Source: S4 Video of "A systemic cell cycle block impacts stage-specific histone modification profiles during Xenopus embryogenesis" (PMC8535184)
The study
The authors incubate Xenopus laevis embryos from early gastrula (stage NF10.5) in hydroxyurea plus aphidicolin (HUA), two DNA synthesis inhibitors used to block the cell cycle at G1/S. They compare their development, gene expression and histone modifications with sibling controls kept in the solvent, 2% DMSO (Mock).

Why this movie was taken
It is part of checking how far HUA-treated embryos differentiate, here through behaviour when touched. It shows a group of HUA-treated embryos at stage NF33 (tadpole) in a single panel, in ordinary colour imaging with no fluorescent marker. A separate movie shows Mock embryos. There is no printed clock, label or scale bar; frame interval, playback speed and magnification are not given. The methods do not describe how the stimulus was delivered or when, so it is unsure whether the touching itself can be seen.

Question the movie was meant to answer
Do HUA-treated embryos move, spontaneously or when touched, and if so which ones, how and for how long?

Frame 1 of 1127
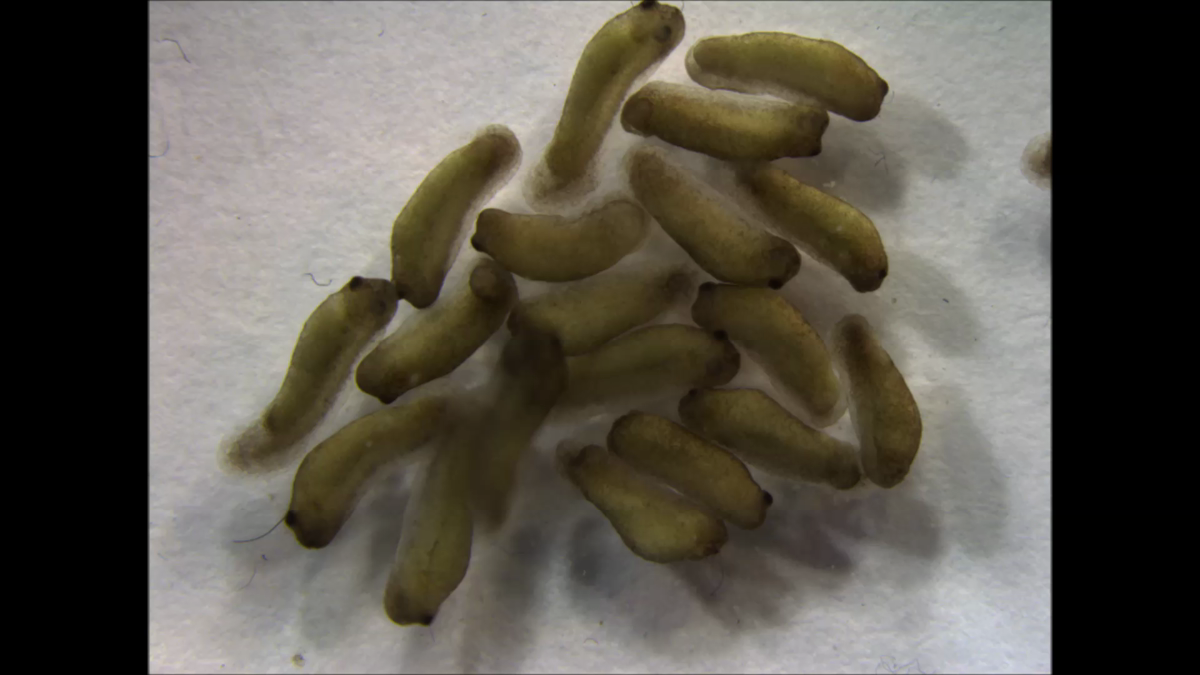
These are Xenopus embryos that have gone from early gastrula to tadpole age with DNA synthesis blocked, so the question is whether cells that largely stopped dividing at gastrulation can still build a working sensorimotor circuit. In normal tadpoles of this age, touch excites Rohon-Beard sensory neurons in the skin. Hindbrain and spinal interneurons pass the signal to motor neurons, which contract the segmented trunk muscle, first bending the body to one side and then, in swimming, alternating sides. Any twitch here would therefore imply excitable, contractile muscle; a response tied to touch would also imply sensory transmission.

The roughly nineteen embryos in the group have formed a recognisable body plan. They have elongated axes, a head often marked by a dark cement gland, and in several a paler rim or blunt tail tip that is probably fin. They are stubby for NF33, with short tails and little obvious eye pigment, which fits impaired growth and morphogenesis. Most lie straight or gently curved, and none is tightly coiled. A central embryo is blurred, but it may simply lie above the focal plane. One frame cannot separate a resting posture from a bend, and no probe is visible, so movement remains untested.

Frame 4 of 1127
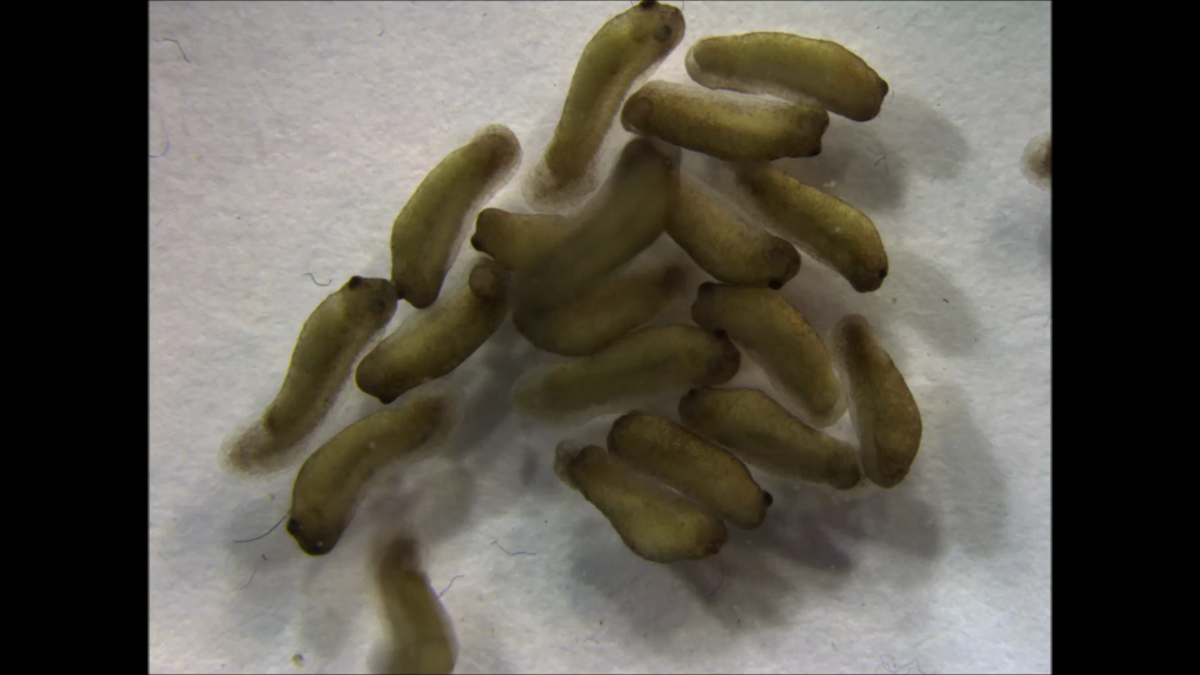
Two HUA-treated embryos are swimming, so at least these two built contractile trunk muscle, and probably a working motor circuit, despite the block to DNA synthesis. The blurred central embryo travels over its neighbours toward the upper part of the group. A second embryo leaves the lower edge of the group with its head leading, its body bending on the way and only the rear part still in view. The earlier blur therefore marks an embryo already raised and probably moving, not just one resting above focus.

The two go in roughly opposite directions while the others stay almost exactly in place, which argues against a water current carrying them. Epidermal cilia can make Xenopus embryos glide, but they would not explain the bending, which points to muscle. Too few frames are available to establish left-right alternation. No probe is visible and movement had probably begun before the first frame, so spontaneous and touch-evoked swimming cannot be separated.

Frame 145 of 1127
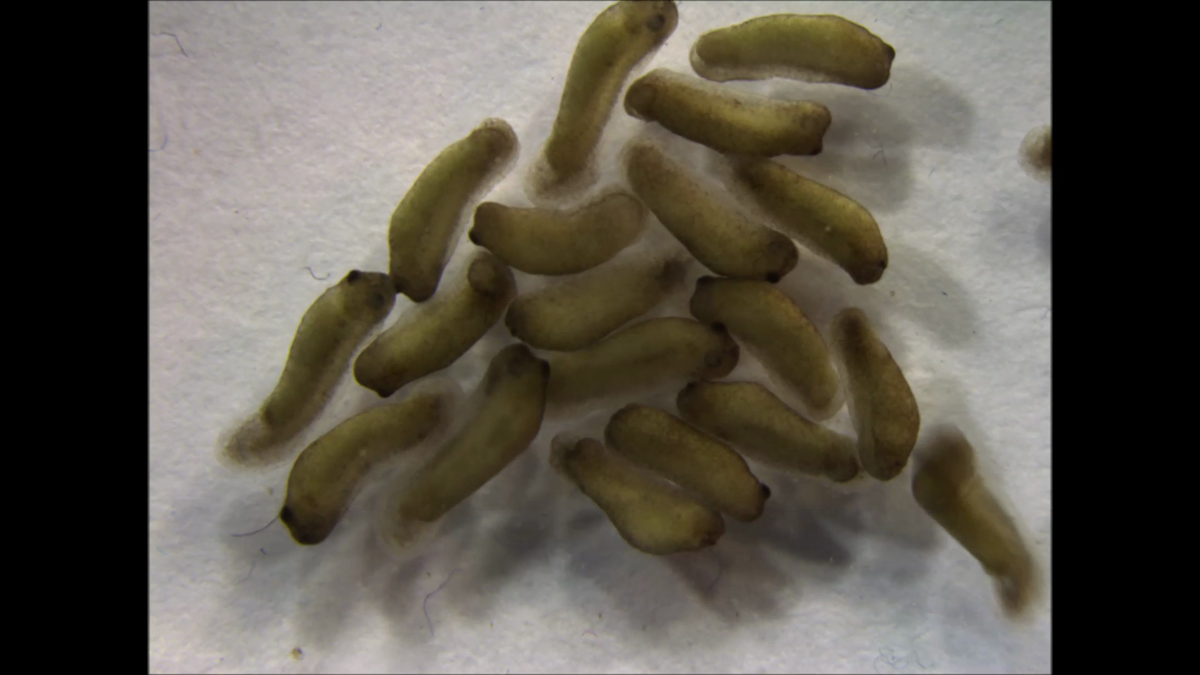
At least two HUA-treated embryos show repeated bouts or sustained swimming, so their trunk muscle and motor drive can support much more than an isolated twitch. The central embryo crosses its neighbours, heads out past the flank of the group and leaves view. Swimmers then come and go along the group's margin, with a brief gap when none is visible. By now one has slipped into the group, while another lies beside it with a bent body. They are probably the original pair returning, but identity is lost outside the field.

The other roughly seventeen embryos show no swimming or coiling. Two near the first swimmer's path shift slightly, probably pushed, yet neither swims away. Bumping is not a controlled touch, so this does not prove insensitivity.

The newcomer's head now abuts a neighbour. In normal tadpoles, pressure on the head or cement gland can stop swimming through inhibitory neurons; whether that happens here is untested. No probe is visible, so what started the swimming remains unknown.

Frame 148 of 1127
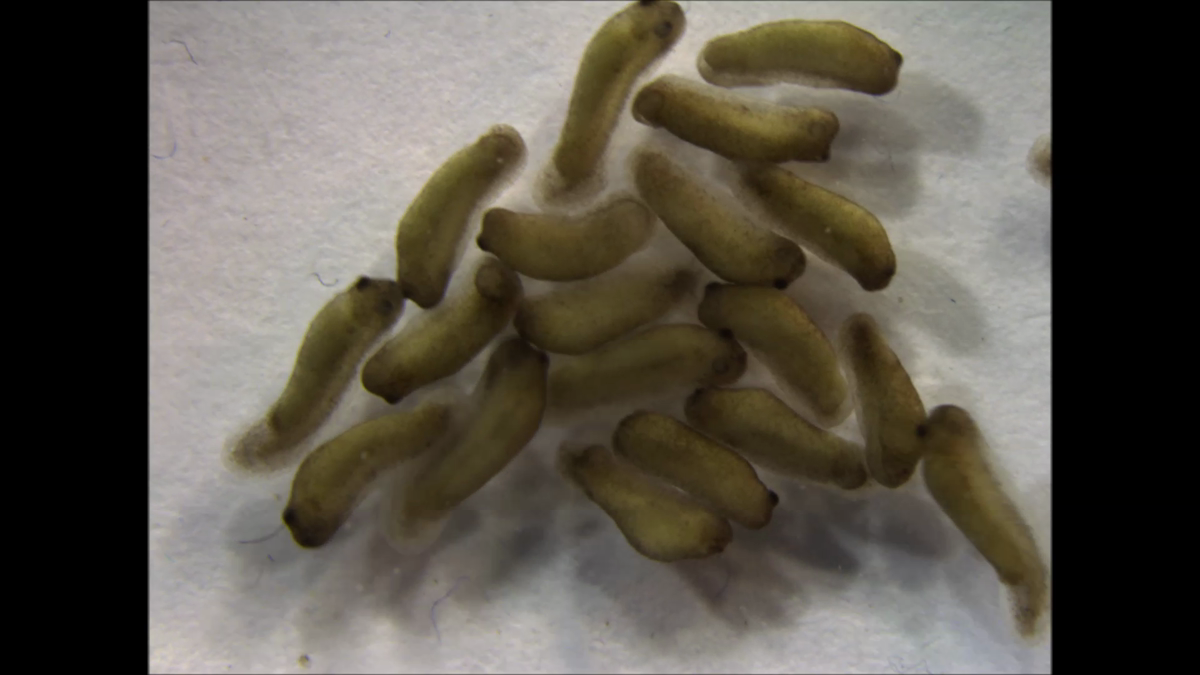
The bent swimmer beside the group has straightened, and its head now meets a neighbour's flank at the cement gland. Its trunk muscle has therefore released a one-sided bend. Either that side relaxed and the notochord and other axial tissue sprang back, or the opposite side contracted; a single straightening cannot tell these apart. Its head was blurred and is now sharp, and its pose barely changes once straight, so it is probably slowing or stopping. In normal tadpoles, cement gland contact excites trigeminal neurons that halt swimming through GABAergic hindbrain inhibition. The timing fits, but simple mechanical blockage would look the same.

The embryo that slipped into the group edges slightly forward, head pressed among its neighbours, without a clear bend; residual momentum or epidermal cilia could do this.

The other embryos shift together with debris in the dish, so that motion is passive. None bends in response, though such a weak disturbance is no real test of touch sensitivity.

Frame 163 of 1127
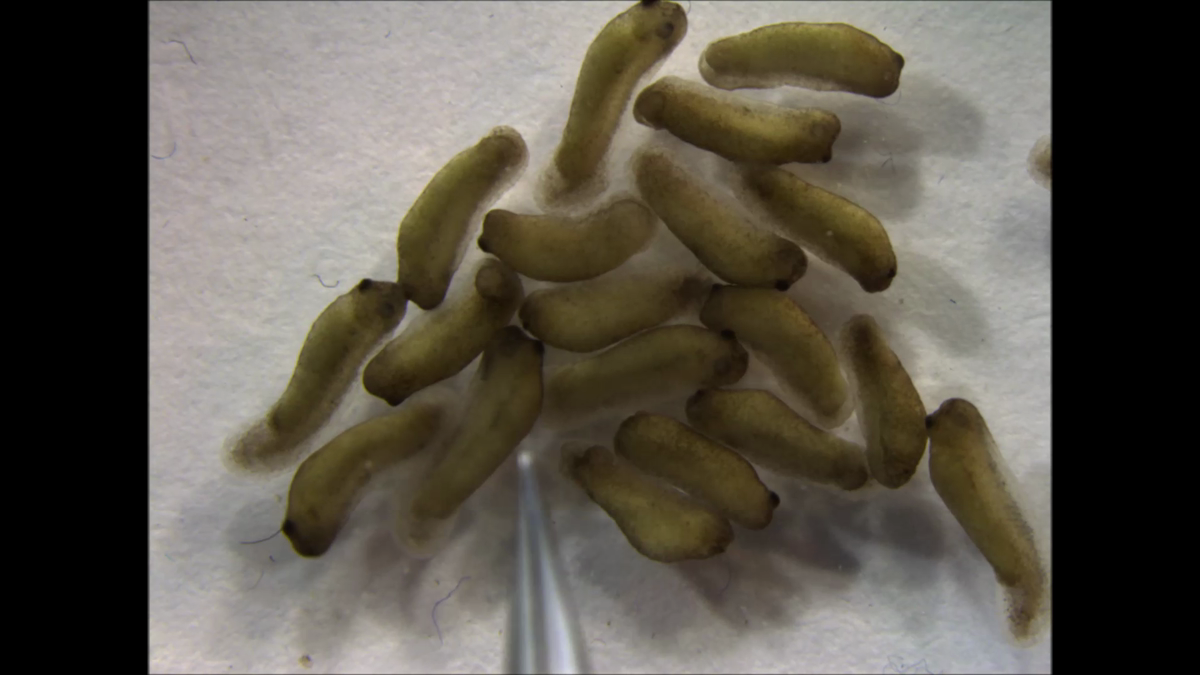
Both swimmers have now come to rest, so muscle drive in these HUA-treated embryos switches off as well as on. The one beside the group stays straight, its head still against its neighbour. This supports the earlier reading that it was stopping, though it does not separate sensory inhibition from simple blockage or a bout ending by itself. The one inside the group only pivots slowly, without a propulsive bend, probably through settling or epidermal cilia.

A fine-tipped probe now enters, so the experimenter can stimulate embryos by touch. It first passes over two embryos at the group's near edge, mostly out of focus; neither is dented or bends, so it probably hovered above them. It then sharpens beside the trunk of the swimmer inside the group, where Rohon-Beard endings would normally sense touch. Contact is not clear, so the lack of response does not yet show insensitivity. The quiet group provides a useful baseline: a prompt bend after clear contact would favour evoked movement.

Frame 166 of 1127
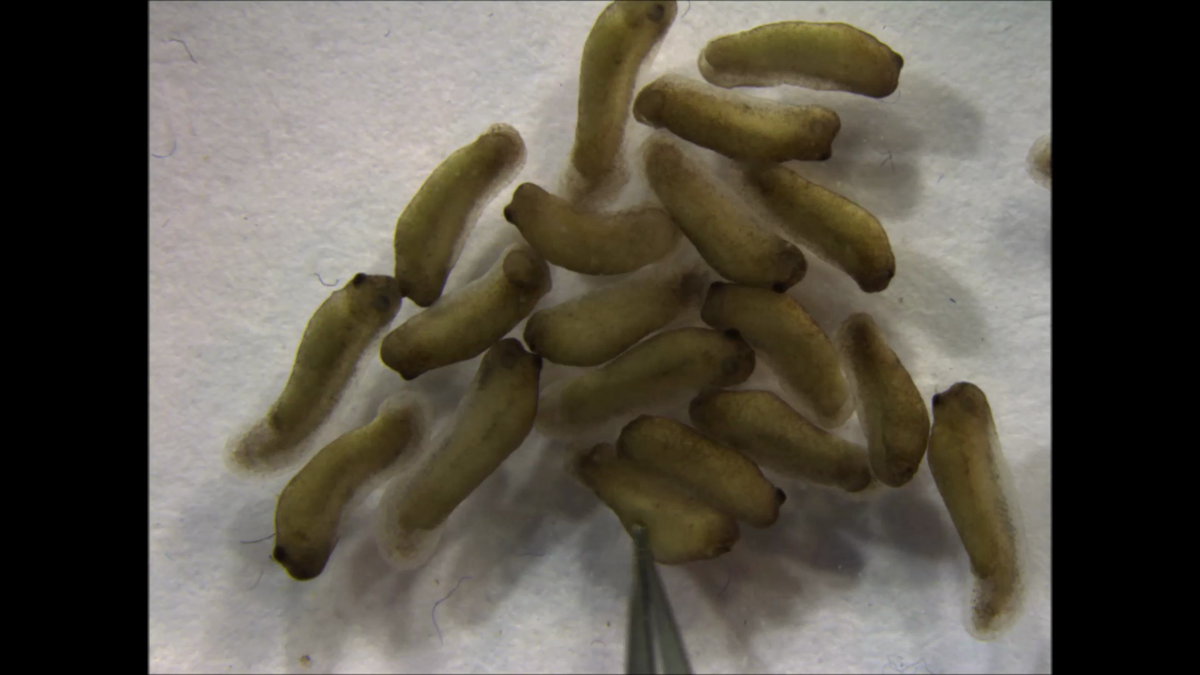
The probe now meets the trunk of a previously still HUA-treated embryo at the group's near edge, and no bend follows. Its tip is sharp against the flank, and the embryo lies closer to its neighbour, so contact is probable. In normal tadpoles, exciting Rohon-Beard neurons in trunk skin produces a first flexion after about 60 to 160 milliseconds (PMC6292811). The silence could reflect sensory, central or muscle failure, or simply a weak touch; a brief twitch between frames could also be missed.

The swimmer inside the group, several neighbours and the probe itself all take new positions almost at once, so a short stretch of recording may be missing. The embryos largely keep their shapes, which suggests pushing or displaced water. One central embryo curves more, but a neighbour shifts against it, so passive bending is likely.

The outlying embryo, probably the other swimmer, turns and straightens slightly while its nearest neighbours stay still. This could be weak muscle activity, but it is too small to call swimming.

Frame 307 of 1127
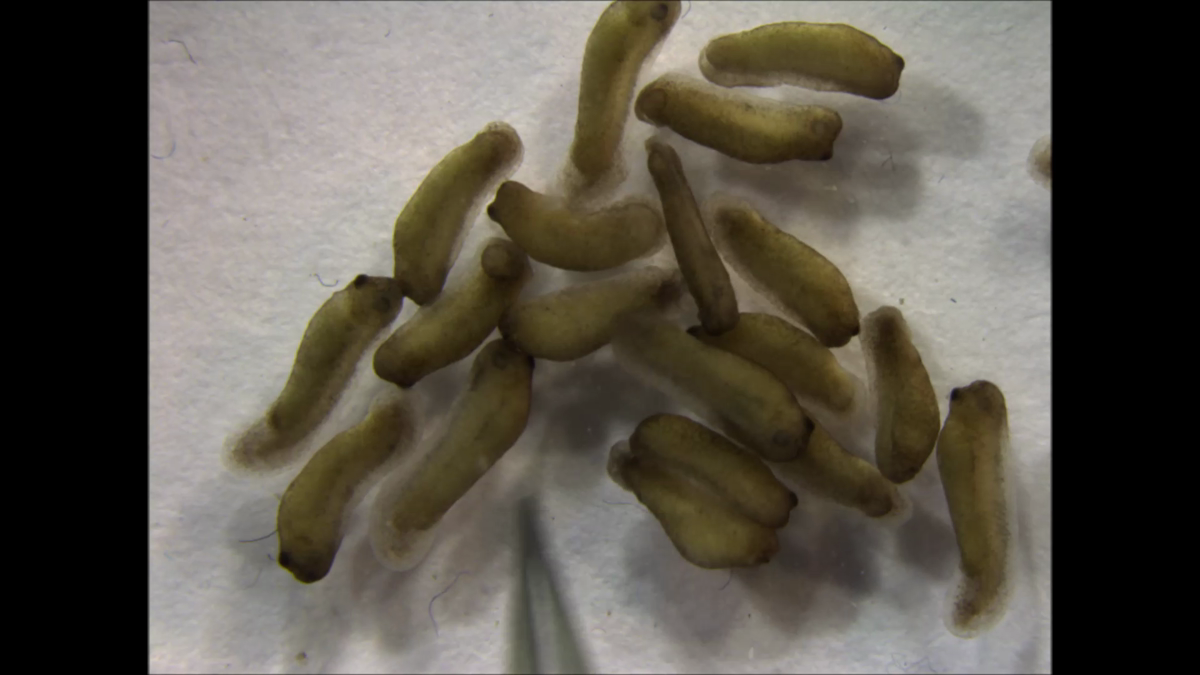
Touch now makes one of the central HUA-treated embryos contract, the first clear touch-linked flexion and in an animal that had not moved before. The tips rest against its rear flank; within a few frames the body shortens and doubles up, then reopens with its tail thrown over its neighbours, pointing away from the tips. When the tips reach the same flank again, it curls a second time, its head folding back sharply, and straightens within a few frames. A push on the rear cannot fold the free head end, so trunk muscle must be contracting, probably driven by Rohon-Beard input through spinal and hindbrain circuits. No swimming follows, so this output stops at brief flexions. The swimmer inside the group keeps its place throughout, so this is a third active embryo.

The two embryos at the near edge separate and tilt as the probe passes, then settle back together without bending, despite repeated close approaches. After the forceps sweep over the far side, another embryo rolls to a narrow view and its neighbours shift with little bending, probably passively. Most of the group stays still.

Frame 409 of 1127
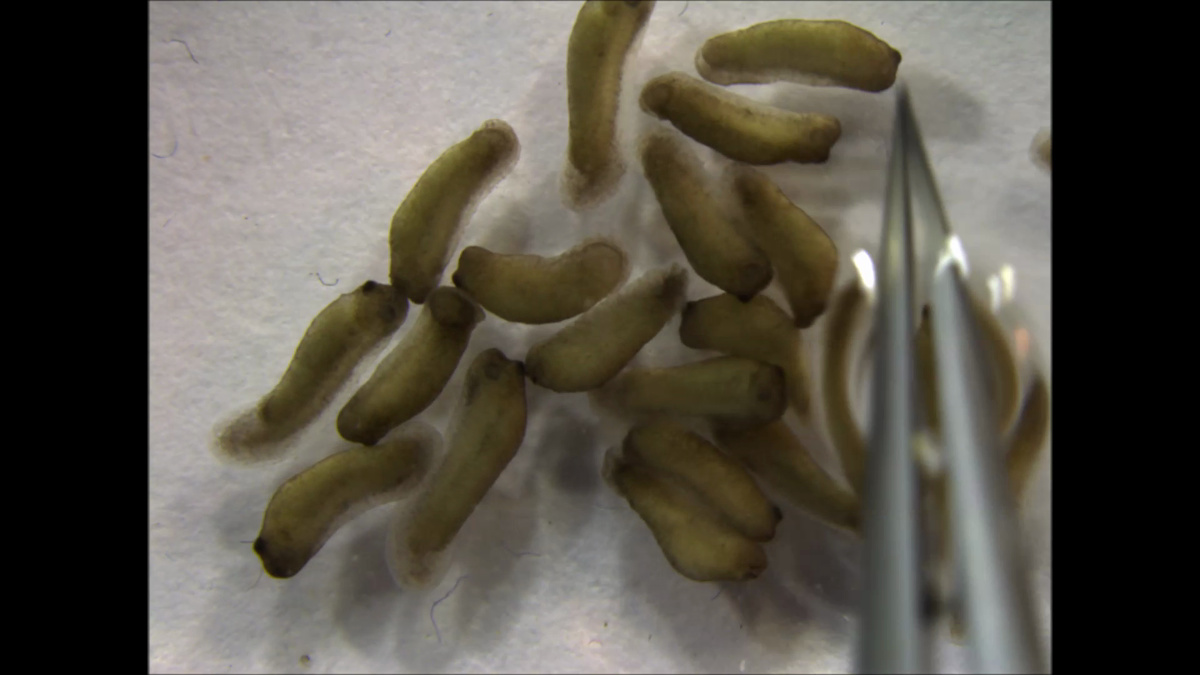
Three HUA-treated embryos flex in quick succession around one forceps contact, well before the current frame. The tips press on the finned tail of the embryo that is partly outside the field. That animal then arches into a C and straightens again, with its tail in a new place. Next, an upper embryo beside that swinging tail bends almost into a U and straightens in nearly the same spot. A central embryo knocked by the sweep then hooks into a J while the tips are held clear of it, and opens again.

Passive pushing fits poorly: the U curls both ends together, and the J forms after the push has ended, though recoil could contribute to this last bend. The tail touch probably excited Rohon-Beard neurons in the first animal; the other two may have answered a bump from the tail, the shove or moving water. None swims away, so single one-sided contractions followed by relaxation fit best.

Earlier, the tips come close to other embryos' ends without a visible bend. The embryo tipped onto its edge slowly rolls back. Curved outlines beside the forceps are refraction at the water surface, not coiling.

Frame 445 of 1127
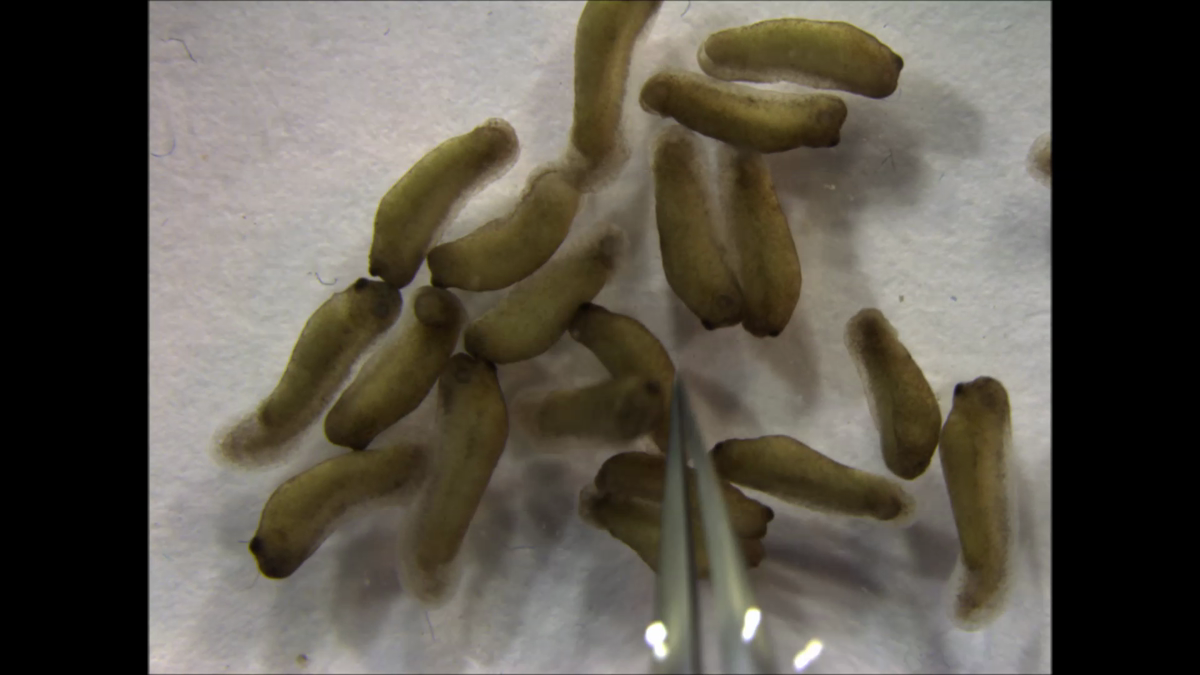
The forceps now clearly touch one of the central HUA-treated embryos, and its body is more sharply curved, with the tip against the convex flank toward the tail and the concave side facing away. A touch-driven contraction is possible, but the direction of the bend does not identify it, because normal tadpoles flex unpredictably to either side when touched (PMC8699619). The same push displaces several central neighbours the same way, so the tail may simply be levered round while the head is braced against its neighbour. The bend appears in step with the sweeping tips and is held while they stay, unlike the quick curl and release of the earlier flexions, which favours levering. Relaxation after the forceps leave would not settle this, since elastic recoil would look alike; swimming would.

Earlier in the interval, one of the upper embryos pivots to lie parallel to its neighbour as the forceps sweep past. It keeps its shape, so it was probably pushed or carried by moving water. The two outlying embryos stay straight and still despite close passes. No embryo starts swimming in view.

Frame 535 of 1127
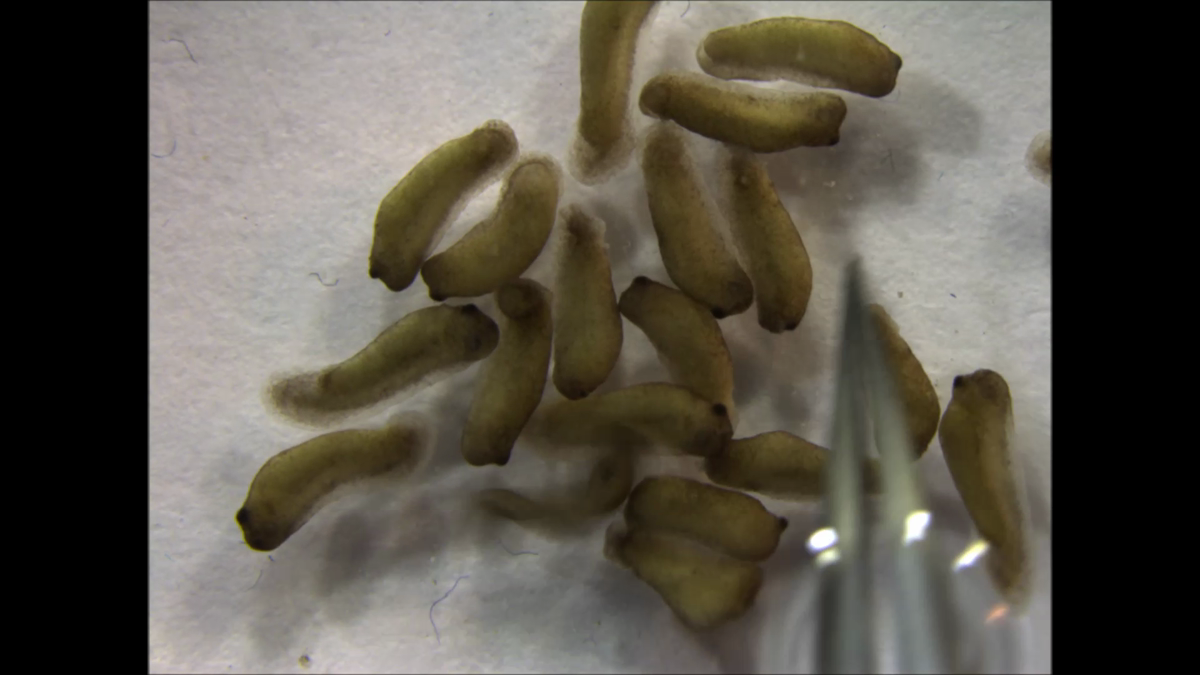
Touch sets off a strong bout in the HUA-treated embryo that swam into the group at the start and has rested at the near edge since. It lies straight while the tips come over its tail; as they sweep across its trunk, it curls into a tight U. Both ends are free and fold toward each other, so the forceps cannot be levering it. The U opens, then a second, weaker curve forms and the animal lifts off the dish, blurred, with the forceps now well away. Rohon-Beard input from tail and trunk skin probably started this, and the second bend shows motor drive outlasting the contact. Both clear bends are on the same side, so left-right alternation is not shown.

Before this, the forceps ploughed through the same part of the group, shoving this animal aside without a clear flexion, so contact does not always suffice. The central embryo touched earlier straightens slowly once released and does not swim, so its bend could still have been forced. Another embryo is tipped end-on by the forceps and swings back within a few frames, which could be recoil. Embryos farther from the sweep stay still, so motor output remains uneven.

